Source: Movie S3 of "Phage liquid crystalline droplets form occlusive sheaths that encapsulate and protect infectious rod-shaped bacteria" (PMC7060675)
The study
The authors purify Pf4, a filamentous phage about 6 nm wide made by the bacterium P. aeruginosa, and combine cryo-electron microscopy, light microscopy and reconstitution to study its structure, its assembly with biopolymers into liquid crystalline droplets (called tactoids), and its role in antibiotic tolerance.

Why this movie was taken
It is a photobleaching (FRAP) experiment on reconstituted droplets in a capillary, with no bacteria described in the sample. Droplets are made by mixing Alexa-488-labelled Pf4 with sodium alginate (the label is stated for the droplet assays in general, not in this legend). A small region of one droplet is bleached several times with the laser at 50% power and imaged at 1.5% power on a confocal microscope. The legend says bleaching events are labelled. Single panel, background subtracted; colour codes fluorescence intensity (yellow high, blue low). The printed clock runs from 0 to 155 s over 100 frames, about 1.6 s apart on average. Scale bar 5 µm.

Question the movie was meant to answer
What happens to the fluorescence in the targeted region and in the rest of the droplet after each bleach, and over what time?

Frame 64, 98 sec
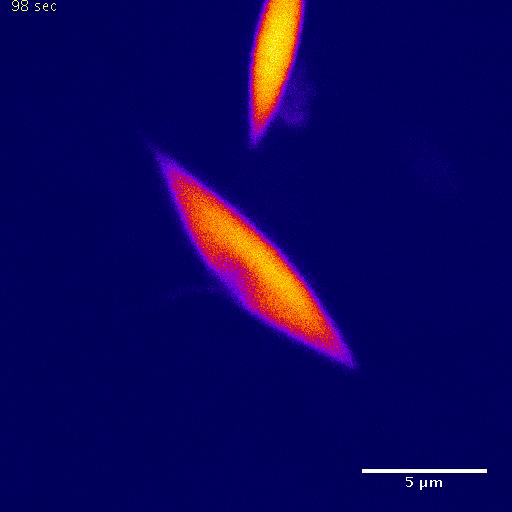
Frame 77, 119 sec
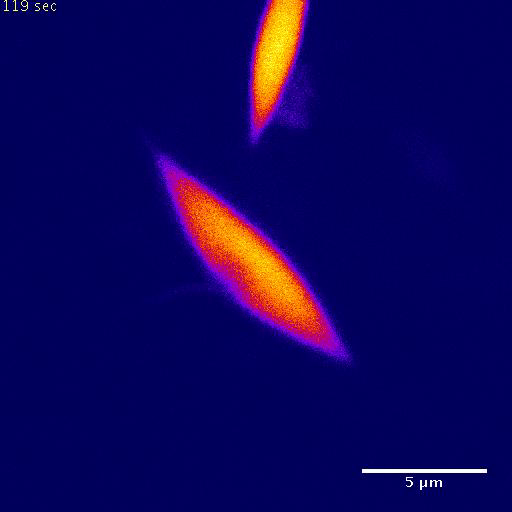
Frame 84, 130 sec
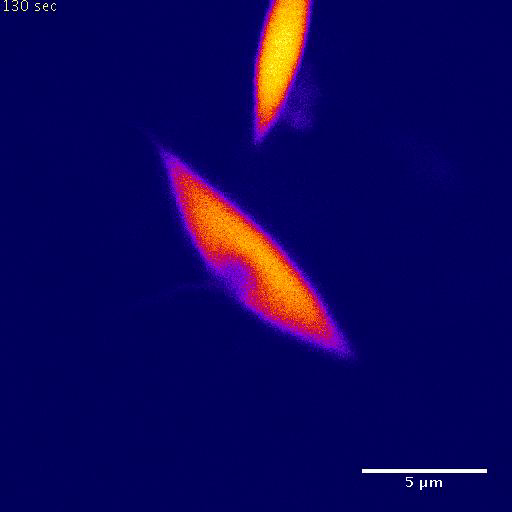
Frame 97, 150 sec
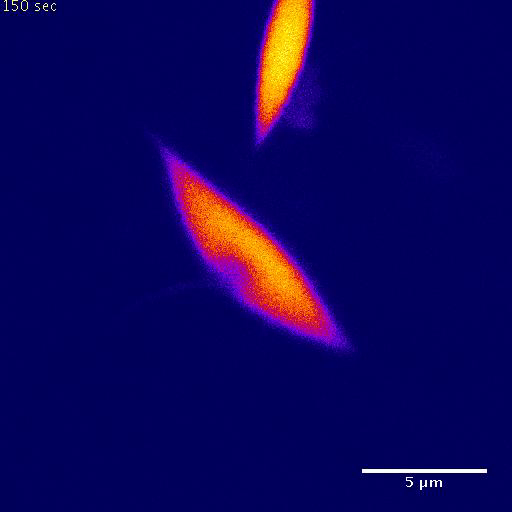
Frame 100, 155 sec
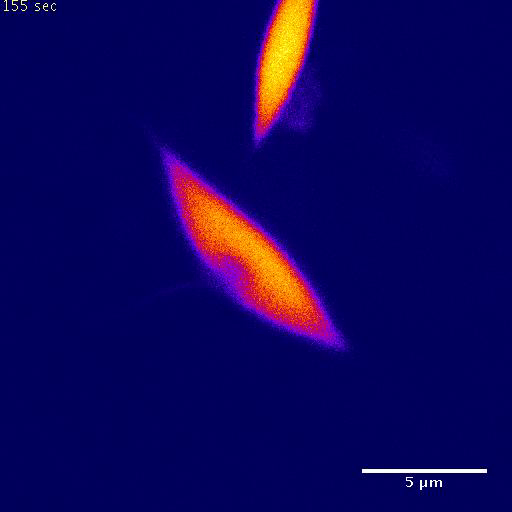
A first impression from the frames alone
Fourth bleach leaves a compact, nearly arrested patch, unlike the first three. Seen: after the pulse labelled at 125 s the patch keeps almost the same size, depth and rounded edge to 155 s. The first two patches blurred along the flank within about 10 s. By the notes' estimates the site ends at about 0.46 of the droplet ends, against 0.88 and 0.80 at the same stage of rounds one and two. Inference: dilution by bleached virions lowers the final level but should not keep a sharp boundary, so local mobility has probably fallen. Candidates are dye-sensitised crosslinking of phage or alginate, a local void or thinning, a defect in rod alignment that blocks sliding, or a longer or stronger fourth dose. If mobility did fall, the laser can write a solid-like inclusion into a liquid crystalline droplet, and repeated bleaching would understate how fluid the droplets are.

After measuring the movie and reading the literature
Repeated bleaching gives narrower, slower-refilling patches in one droplet
In the one phage droplet filmed, each of four laser pulses on the same spot left a narrower dark patch that took longer to refill, which could mean that the laser gradually immobilises phages there, although that cause was not tested.

A Pf4 tactoid is a spindle of aligned phages expected to slide past one another. Here one flank of one droplet is bleached four times, and the first reader saw the last dark patch stay compact. The controls that would decide the cause (a fresh site, a scavenger, a second label, the pulse log) do not exist in this file, and no other movie shows bleaching.

What is seen, in 1 droplet over 4 of 4 successive pulses: the patch starts narrower each time (sigma 1.17, 1.05, 0.82, 0.68 µm) and refills more slowly (time constant 5.7, 7.4, 9.3, 17 s). The fourth patch does not widen.

Two parts of the claim fail. The fourth patch is not arrested: it loses over a third of its depth. Nor is it a sudden exception, since round three is intermediate. The impression of arrest is partly drift: the droplet moves away from the fixed circle in round four and into it in round three, so a fixed reading gives early recovery of -0.05 against 0.90. The paper's Fig. 3A shows the same flat fourth segment; the text passages found do not discuss it.

Some measurements go against my reading. After the first frames, widening is weak in every round by two model-free measures, so the spread is mostly present by the first image. Fitted spreading coefficients do fall from about 0.1 to at most 0.001 µm²/s, but they depend on a model that also needs a uniform decay, so I no longer headline them. The rim band is unreliable.

Simulated repeated bleaching at constant mobility, with or without a fixed immobile fraction, keeps the starting width nearly constant and makes the fourth recovery more complete than the first, the opposite of the data. It does not reproduce the broad first patch, however. The patch moves with the droplet, so it is not a laser leak, and the protocol states one bleach setting. A changing focus or tilt is the strongest rival.

I put a local loss of mobility at 50% and dye-driven crosslinking at 30%. Mechanism is inference only. The nearest known result is laser gelation of dye-loaded spidroin droplets during bleaching; Pf4 FRAP with a 45.6% immobile fraction is also published. What is left as new is a graded, pulse-by-pulse change in a phage tactoid, in a single droplet: a caution about repeated bleaching.

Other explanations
1. Focus or tilt change. A sharper later bleach spot would give narrower patches. For: the neighbour brightens 94→132 while the target's reference band stays near 115, so height may be drifting. Against: a narrower patch should refill faster, and it refills more slowly. 25%.
2. Drift with lab-fixed reading. Distorts the fixed-circle curve; in droplet coordinates the trend survives. As sole cause 6%.
3. Pre-existing immobile fraction. Simulated at 30% and 46%: fourth-pulse recovery rises to 0.92 or more, against a fall seen. 3%.
4. Dilution by bleached virions. Removed by the pre-pulse ratio; constant-mobility simulation shows no narrowing. 3%.
5. Longer or stronger fourth pulse. SI gives one automated setting; depth is similar (0.45-0.54) and integrated deficit smallest in round 4. Pulse log not available. 5%.
6. Spot nearer the edge: about 0.81, 0.86, 0.89, 0.85 of the width (inferred), and included in the simulation. 3%.
7. Local void, alignment defect or pinning by the faint fibre near the site. Not testable. 4%.
8. Laser leak at a fixed spot. The round-4 patch moves with the droplet (slope 0.81, r 0.94). 1%.
Reversible dye dark states could add non-spreading recovery in all rounds but do not explain slowing.

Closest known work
Nearest: PMC11258780 (opened): bleach pulses gel dye-loaded spidroin condensates within seconds and labelled protein does not refill; tau recovers normally. Same: a FRAP laser arrests a condensate. Different: silk protein, 20 s pulses, not a liquid crystal. Left as new: a graded, pulse-by-pulse change in a phage tactoid, in one droplet, cause untested.
PMC10730611 (opened): FRAP of Pf4 and fd tactoids, 45.6% immobile fraction for Pf4, one bleach event, drift-corrected; no repeated bleaching found.
PMC13183982 (opened): UV thymine dimers make DNA condensates solid-like and stop FRAP recovery; different chemistry, whole-droplet dose.
PMC11455965 (opened): repeated FRAP of one nucleus without obvious phototoxicity; a contrary case.
PMC7619265 and PMC13262939 (opened): Pf4 tactoids; no FRAP found.
PMC4169462 (abstract only): photoswitching distorts FRAP.
No paper found on bleach-induced mobility loss in phage tactoids (search covers titles and abstracts only).

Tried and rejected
- Fits on a simply shifted strip were unstable; replaced by droplet coordinates and a sloping baseline.
- 'Nearly arrested' and 'only the fourth': rejected.
- My first wording, an at least tenfold fall in spreading: withdrawn as a headline, since FWHM and flank/centre ratio show little later widening in any round.
- Pre-existing immobile pool: first argued, then simulated and rejected.
- Laser leak: rejected.
- Jump in neighbour brightness at frame 21 (94→111): the target's reference band rose too (115→129), so gain or excitation is likely for the step; the later slow divergence is not explained.
- One script failed part-way; only lines printed before the error are used.
- Compressed colour movie: diffusion values are apparent, not calibrated.

